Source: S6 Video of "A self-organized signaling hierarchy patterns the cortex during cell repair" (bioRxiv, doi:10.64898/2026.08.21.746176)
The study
The authors wound Xenopus laevis oocytes with a laser, film the cell cortex during repair, and use an automated image-analysis program to ask how Rho GTPases and proteins downstream of Cdc42 are arranged in space and time.

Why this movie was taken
It follows p190RhoGAP, a protein that inactivates Rho, together with active Cdc42 in a control oocyte. Left: confocal movie; red is mCh-wGBD, a probe that binds active, GTP-bound Cdc42 (Cdc42-T); cyan is 3xeGFP-p190RhoGAP (P190). Each image is an average projection of five optical planes 1 µm apart. Right: spatially averaged, normalized intensity of both signals from the same movie, plotted against distance from the wound center (0 on the x-axis; more negative means farther away). Frames are 6.4 s apart; the printed clock runs from 0.0 to 185.6 s. The exact moment of wounding is not stated. Scale bar length is not stated for the movie (20 µm in the paper's micrographs).

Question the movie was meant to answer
Where and when do p190RhoGAP and active Cdc42 signals change after wounding, and how are their positions related over time?

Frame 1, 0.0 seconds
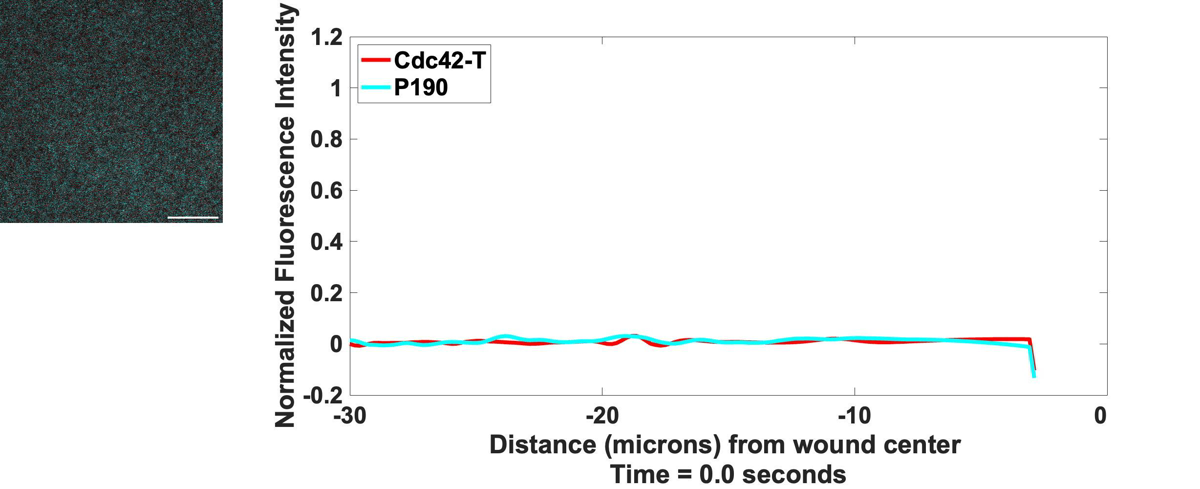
The Xenopus oocyte is a single giant cell whose plasma membrane rests on an actin-rich cortex, and it must reseal and rebuild both quickly if punctured. In earlier work on this system, calcium entering through a wound triggered membrane patching and local activation of the GTPases Rho and Cdc42, which sort into concentric zones: active Rho inside, with myosin-2, and active Cdc42 around it, driving actin assembly. Together they build a contractile actomyosin ring that closes over the hole. Keeping the zones apart requires local inactivation as well as activation. p190RhoGAP speeds GTP hydrolysis by Rho, so where it gathers relative to active Cdc42 could show where Rho is being switched off; Rho activity itself is not labelled here.

The cortex now looks unwounded, or at least has not yet responded. The Cdc42-GTP probe and p190RhoGAP are both spread as fine, even speckle, with no hole, ring or patch, and both radial profiles lie near zero from 30 to about 3 µm from the future wound center. Since the profiles are normalized, zero probably means baseline rather than absence of protein. The drop at the innermost point probably reflects averaging over few pixels, not local depletion.

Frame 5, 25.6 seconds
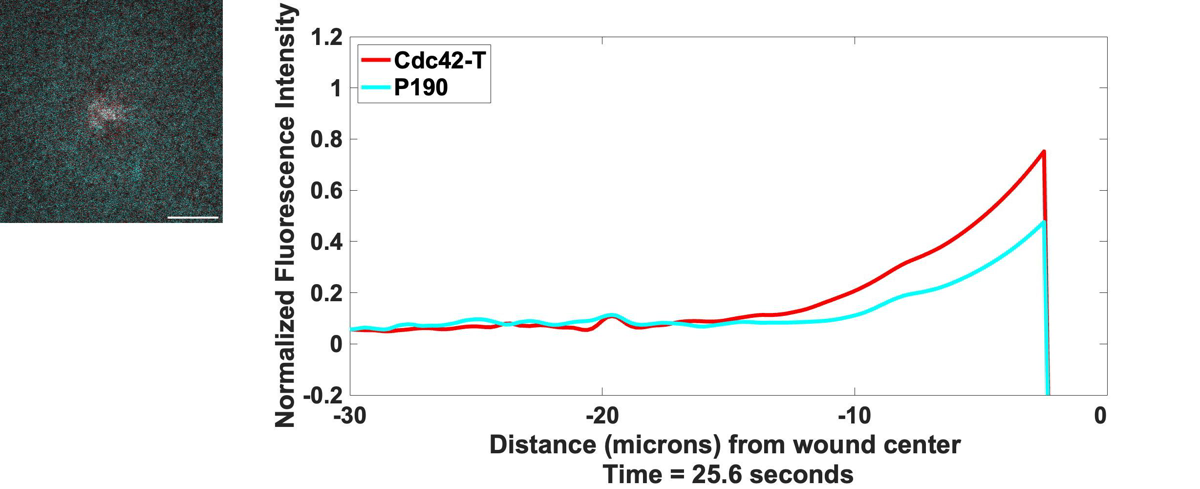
The oocyte has been wounded and is already responding. Both signals were still flat at 12.8 s, then rose at the wound by 19.2 s, so the laser probably struck between those times. By 25.6 s the Cdc42-GTP probe reaches about 0.75 and p190RhoGAP about 0.48 near 2.5 µm from the center, up from roughly 0.44 and 0.28 one frame earlier. Calcium entry, not imaged here, is the likely trigger.

The two have not sorted into zones: both form one irregular, overlapping patch that is highest at the innermost measured point. Cdc42-GTP signal spreads somewhat farther, to about 12 µm against about 10 µm for p190RhoGAP, leaving a fringe richer in the probe. The matching rise suggests shared recruitment, but vesicles and cytoplasm plugging the hole, or laser-induced fluorescence, could also brighten both channels, so this patch is not yet clear evidence of Cdc42 activation. The distant cortex also brightens, in both channels and to 6 to 9% above its level before wounding, so this is more than recovery from the previous, partly dark scan. A rise across the whole field suggests a shift of the cortex relative to the focal planes rather than local recruitment.

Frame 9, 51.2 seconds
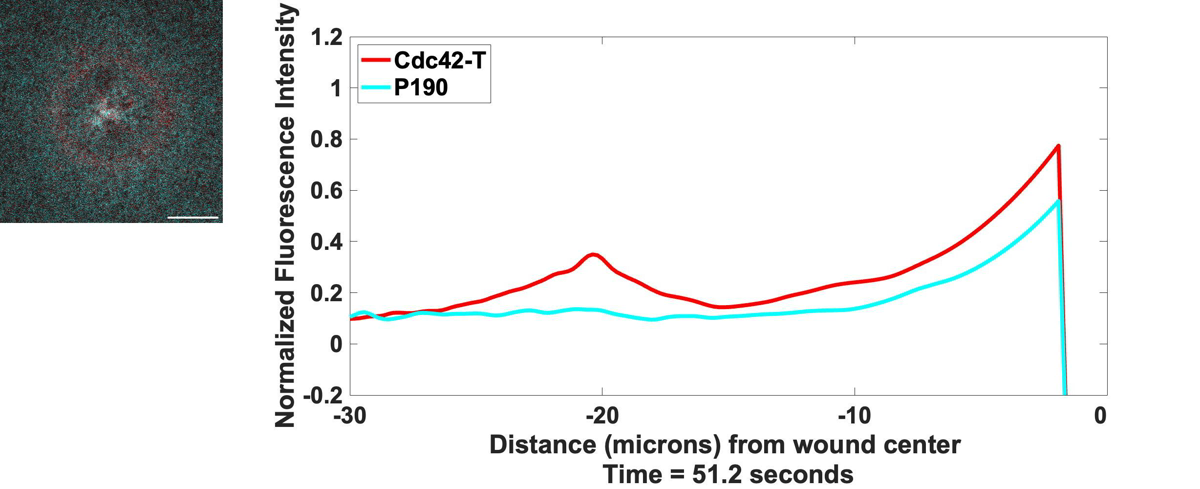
The oocyte is now switching on Cdc42 in a ring around the wound, well outside the central patch. The Cdc42-GTP probe peak about 20 µm from the center climbs from roughly 0.17 at 38.4 s to 0.24, then 0.35 at 51.2 s, and the ring becomes visible in the cortex. It rises with little shift in radius and a trough remains near 15 µm, so the zone probably forms by local activation rather than by the patch spreading outward. A slight bump was already there at 25.6 s in both channels, so that alone was not activation.

p190RhoGAP stays near 0.13 at this radius, so its recruitment does not accompany the first Cdc42 activation, and a general brightening cannot explain the ring. Both signals still overlap in the center, where p190RhoGAP edges up to about 0.56 and the probe changes little. This makes the patch look like a separate population, perhaps plugging material. Active Rho would be expected inside the ring, but is not imaged.

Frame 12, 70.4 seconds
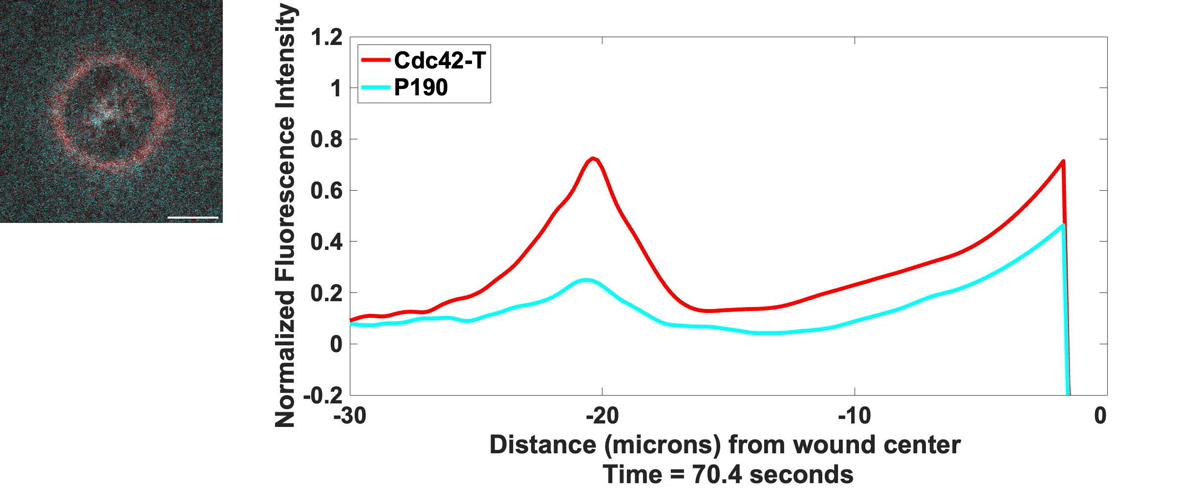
The oocyte is now recruiting p190RhoGAP to the zone where Cdc42 is active. The Cdc42-GTP peak climbs steadily from 0.35 to 0.72 and the ring becomes continuous, while p190RhoGAP at nearly the same radius goes from almost flat at 51.2 s through about 0.16 and 0.19 to 0.25. Its broad peak, at about 20.5 to 21 µm, sits on or marginally outside the Cdc42 peak, with a trough inside.

Detectable p190RhoGAP therefore lags Cdc42 activation by roughly 10 to 20 s, as expected if active Cdc42 or the actin it assembles recruits the GAP; timing alone cannot prove this, and noise could hide an earlier rise. Placed here, the GAP could keep Rho off within the Cdc42 zone and confine active Rho further in. The ring radius has not changed, so the zone is still intensifying rather than closing. Central p190RhoGAP falls to about 0.46, so the two p190RhoGAP populations behave differently.

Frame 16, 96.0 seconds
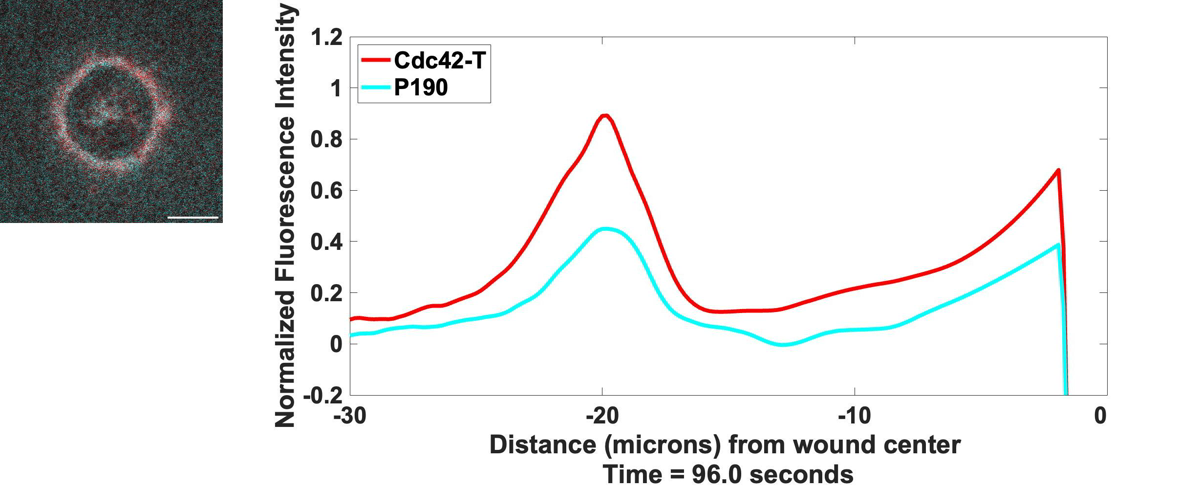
The oocyte keeps loading p190RhoGAP onto the Cdc42 zone as Cdc42 activation begins to level off. The Cdc42-GTP peak rises from 0.72 to 0.85 by 83.2 s but only to 0.89 by 96.0 s, whereas p190RhoGAP climbs steadily from 0.25 to 0.45. The GAP is therefore catching up, which fits delayed recruitment downstream of active Cdc42, perhaps through newly assembled actin.

The p190RhoGAP peak has also shifted from marginally outside the Cdc42 peak to level with it, near 20 µm, with a blunt inner shoulder; in the cortex, overlap is strongest along the ring's inner part, leaving a Cdc42-rich outer fringe. The earlier outward offset was therefore transient, or noise in a weak peak. A GAP biased inward could help inactivate Rho where the two GTPase zones meet, but Rho is unlabelled. The Cdc42 peak has moved inward only about 0.5 µm, at most the start of closure. Central p190RhoGAP declines to about 0.39 as the ring population grows.

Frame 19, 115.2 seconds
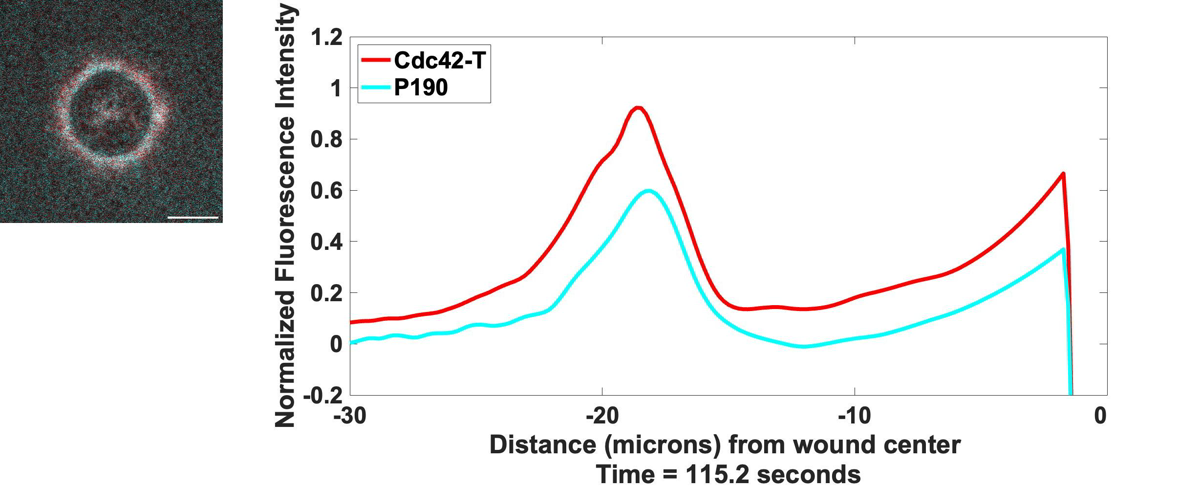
The oocyte is now closing the wound: the Cdc42 zone, nearly stationary until now, moves inward while holding its strength. The Cdc42-GTP peak travels steadily from about 19.9 to 18.5 µm, roughly 4 µm per minute, but plateaus near 0.92, so activation and inactivation are probably close to balance. Both flanks of the zone move in, so it translates rather than simply widening inward. Actomyosin contraction could drag the cortex, or Cdc42 could be activated ahead and inactivated behind; these profiles cannot separate the two.

p190RhoGAP keeps accumulating, from 0.45 to 0.60, so its recruitment continues after Cdc42 activity has levelled off, as expected if it follows a slower product such as actin. Its peak moves slightly faster, to about 18.1 µm, opening a small but growing inward offset of about 0.4 µm. This strengthens the case for an inner bias, toward where active Rho is expected, though the zones still overlap heavily. The central patch barely changes.

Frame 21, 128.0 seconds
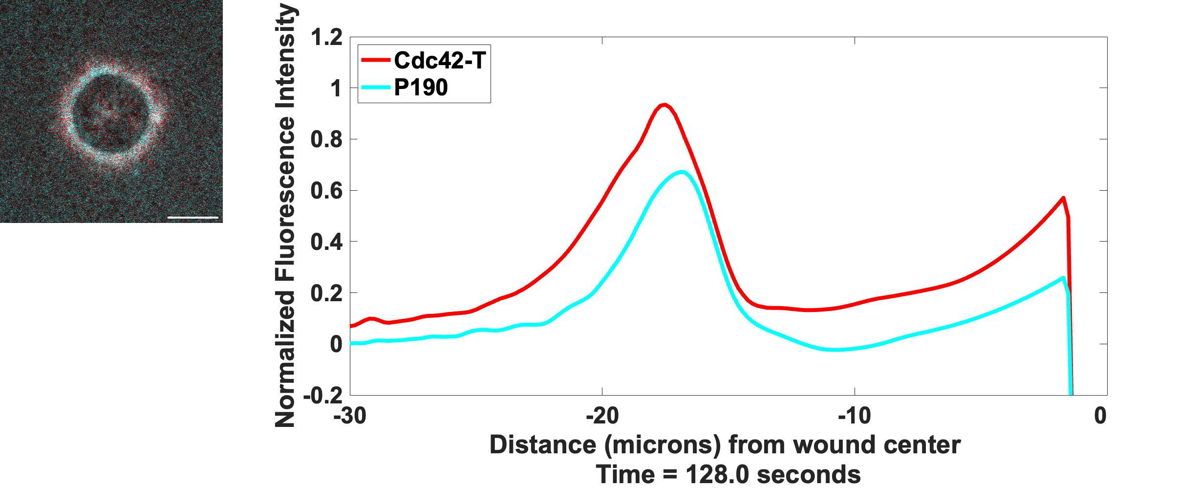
The oocyte keeps closing the wound, and p190RhoGAP is becoming more concentrated on the leading, inner side of the Cdc42 zone. The Cdc42-GTP peak moves from about 18.6 to 17.5 µm, roughly 5 µm per minute, but stays near 0.92, so activity is being sustained as the zone travels. p190RhoGAP still accumulates, more slowly than before, from 0.60 to 0.67, and its peak moves faster, to about 17 µm, widening the inward offset to about 0.6 to 0.7 µm.

The whole p190RhoGAP band is displaced, not just its peak: at half of each signal's own peak, its inner flank leads by about 0.3 to 0.4 µm, while its outer flank lies about 1 µm inside that of the Cdc42 probe. The two curves nearly touch on the inner side only because the Cdc42 curve stands higher on the normalized scale. The GAP therefore probably favours the front part of a zone it still shares with Cdc42, perhaps following compacted actin there, where it could keep Rho from spreading outward; without a Rho or actin probe, both ideas remain untested. Central signal falls in both channels, consistent with the plugging material dispersing or bleaching.

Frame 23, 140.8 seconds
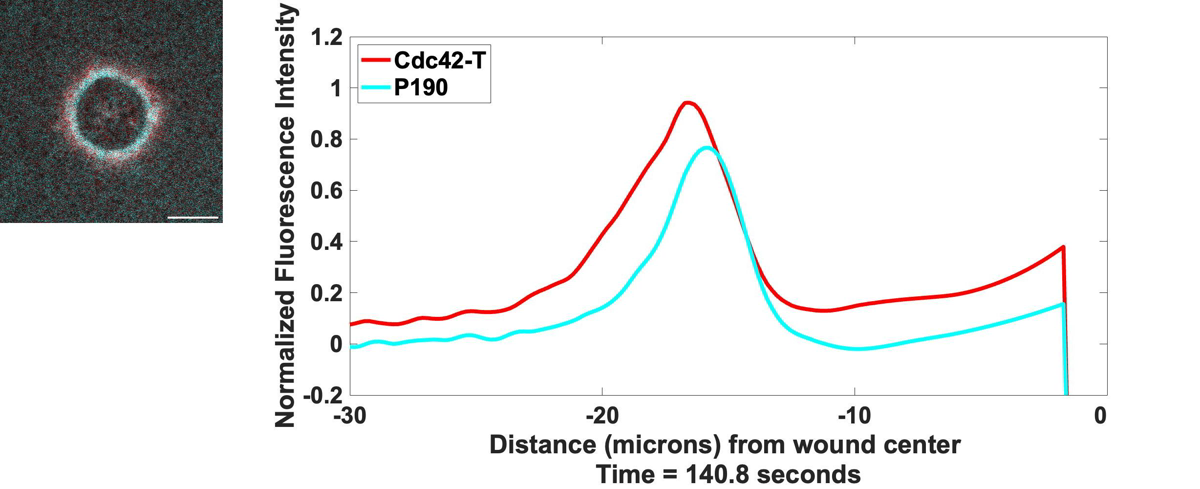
The oocyte keeps drawing the wound closed at about 4 to 5 µm per minute, while p190RhoGAP becomes concentrated in a tighter band at the front of the Cdc42 zone. The Cdc42-GTP peak moves from about 17.5 to 16.6 µm at a steady 0.94, with its long outer tail kept. The p190RhoGAP peak rises from 0.67 to 0.77 and reaches about 15.9 µm, but its signal 18 µm out drops from roughly 0.55 to 0.36.

Net recruitment now seems to have ended. As the band narrows slightly and its circumference shrinks, the summed p190RhoGAP signal in the ring changes by only a few percent, after a clear rise in the previous intervals. This brightening could therefore be largely compaction, perhaps with contracting actin. Turnover hidden by balanced gain and loss remains possible.

The peak offset holds near 0.7 µm and the inner flank leads by about 0.4 to 0.5 µm at half height, so the fronts travel together, while the outer flanks separate from about 1 to 1.4 µm. The GAP is placed where it could limit Rho at the expected Rho–Cdc42 border. Central signal keeps fading in both channels.

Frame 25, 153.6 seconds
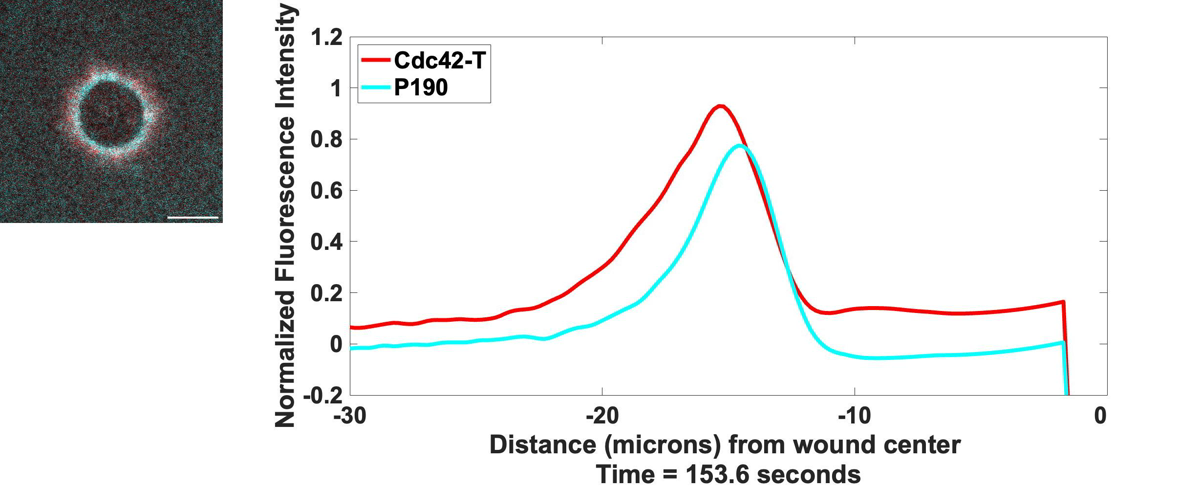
The oocyte keeps closing the wound, slightly faster at about 6 µm per minute, and both zones now advance with nearly constant intensity and shape. The Cdc42-GTP peak moves from about 16.6 to 15.3 µm and the p190RhoGAP peak from 15.9 to 14.6 µm, preserving the 0.7 µm inward offset. At half height the p190RhoGAP inner flank still leads by about 0.5 µm, so the GAP remains at the front of the Cdc42 zone, toward where active Rho is expected.

p190RhoGAP has stopped brightening, at about 0.77. With band width unchanged and circumference about 8% smaller, the ring total falls slightly. Compaction alone should have brightened it, so loss of p190RhoGAP, or bleaching, probably offsets it. Cdc42-GTP likewise drops behind the moving zone, from about 0.43 to 0.30 at 20 µm, consistent with inward transport, or with active Cdc42 being lost while new activation moves inward.

The central patch has nearly disappeared, while p190RhoGAP in the ring does not increase, so nothing suggests that the patch feeds the ring. The p190RhoGAP signal inside the ring has now fallen below that of the distant cortex, whereas the Cdc42 probe has not.

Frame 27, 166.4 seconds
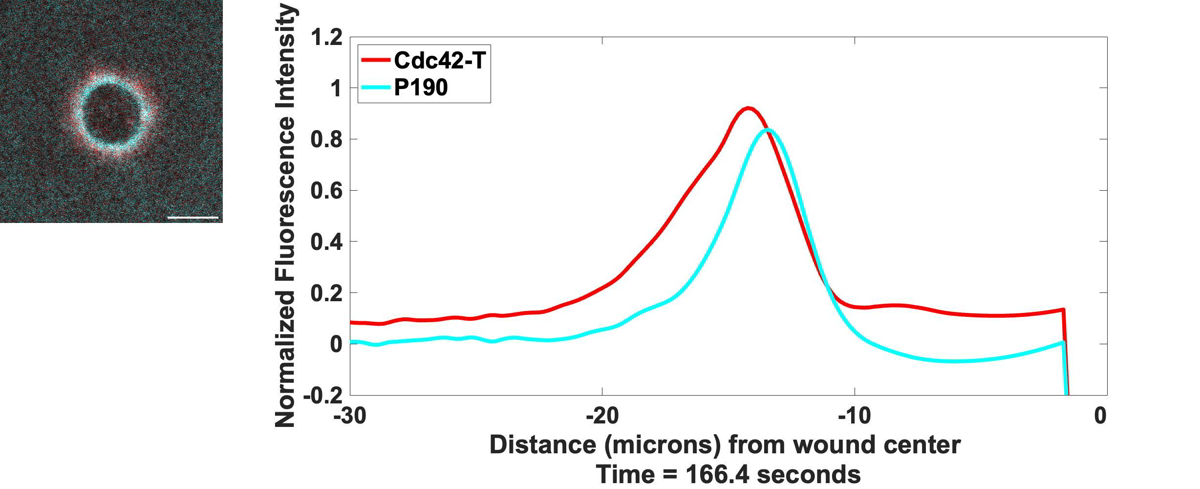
The oocyte keeps closing the wound at about 5 to 6 µm per minute, and p190RhoGAP holds its place at the front of the Cdc42 zone. The p190RhoGAP peak moves from about 14.6 to 13.5 µm and the Cdc42-GTP peak from 15.3 to 14.2 µm, so the offset stays near 0.7 to 0.8 µm. The p190RhoGAP curve now stands clear of the Cdc42 curve on the inner side, but mainly because it is taller: at half of each signal's own peak, its inner flank leads by the same 0.5 µm as before. The GAP stays where it could trim the outer edge of active Rho as the ring advances.

p190RhoGAP rises from 0.77 to 0.84, mostly in the last step, when the distant cortex also brightens by about 5% in both channels, so part of this rise is probably a change across the whole field rather than recruitment. With about 8% less circumference, its ring total does not grow. The Cdc42-GTP total also declines by several percent, as its peak stays near 0.92 on a shrinking ring and its signal at 20 µm falls from about 0.30 to 0.22. In earlier work, active Cdc42 was lost throughout its zone rather than only at the rear (PMC6910828), so the fall behind the zone may mean that new activation has moved inward.

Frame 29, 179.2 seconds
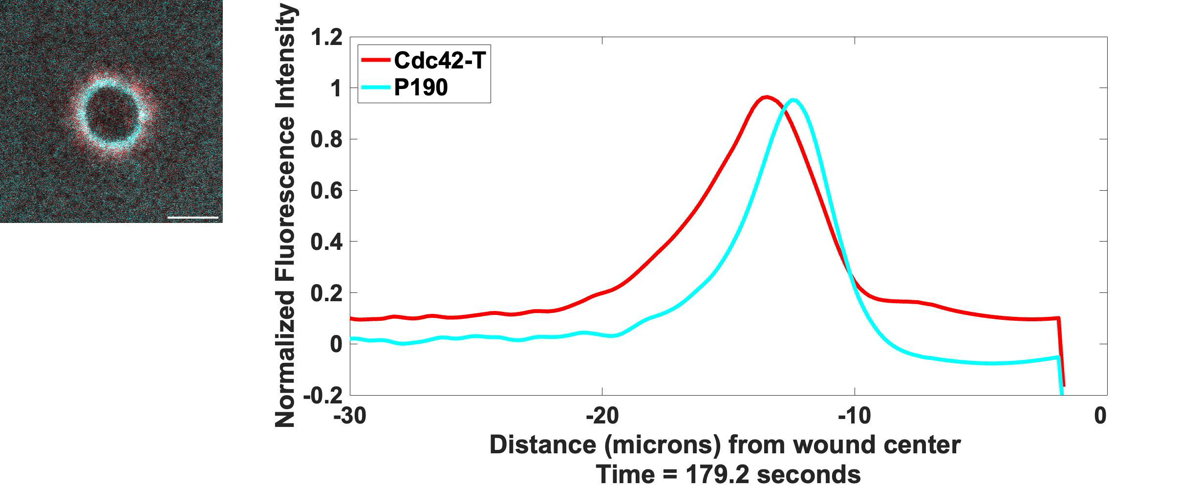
The oocyte keeps closing the wound at roughly 4 to 5 µm per minute, and the p190RhoGAP peak now leads the active Cdc42 peak more clearly. The p190RhoGAP peak moves from about 13.5 to 12.4 µm, while the Cdc42-GTP peak moves only from 14.2 to 13.5 µm, widening the offset to about 1 µm. Much of this comes from the Cdc42 peak becoming blunter, because its inner flank keeps pace and the lead of the p190RhoGAP inner flank at half height stays near 0.5 µm. The GAP is therefore leading by a modest amount, still within a heavily overlapping zone, where it could limit Rho just ahead of peak Cdc42 activity.

p190RhoGAP brightens from 0.84 to 0.95 at unchanged band width as its circumference shrinks about 8%. The distant cortex brightens slightly again in both channels, so the rise is partly field-wide, and the ring total changes little. That favours compaction, probably with contracting actin, or balanced turnover over large net recruitment. The Cdc42-GTP total is also nearly unchanged, with a peak between 0.92 and 0.99. Its signal still declines behind the zone, from about 0.40 to 0.33 at 18 µm, consistent with activation moving inward while active Cdc42 is lost, or with inward transport.

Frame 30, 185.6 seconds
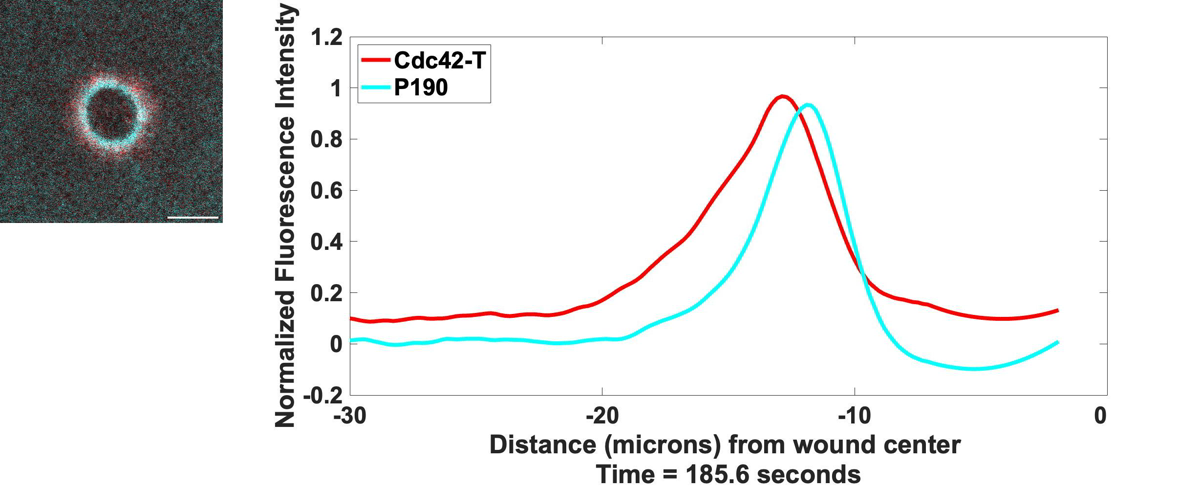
The oocyte is still closing the wound as the movie ends, at about 6 µm per minute, and both zones advance together. The Cdc42-GTP peak moves from about 13.5 to 12.9 µm and the p190RhoGAP peak from 12.4 to 11.9 µm, keeping the 1 µm inward offset. Peak heights barely change, while Cdc42-GTP signal behind the zone drops from about 0.57 to 0.5 at 16 µm, again fitting loss of active Cdc42 as activation moves inward, inward transport, or both.

Inside the ring, p190RhoGAP lies below the distant cortex, near −0.1, so the GAP is not building up in the area the ring encloses; the small rise at the innermost points probably comes from few pixels.

Overall, Cdc42 is activated first, p190RhoGAP joins 10 to 20 s later, and it then shifts to the zone's inner side during closure. That fits recruitment downstream of Cdc42 and restraint of Rho at the inner border, but neither is tested here.

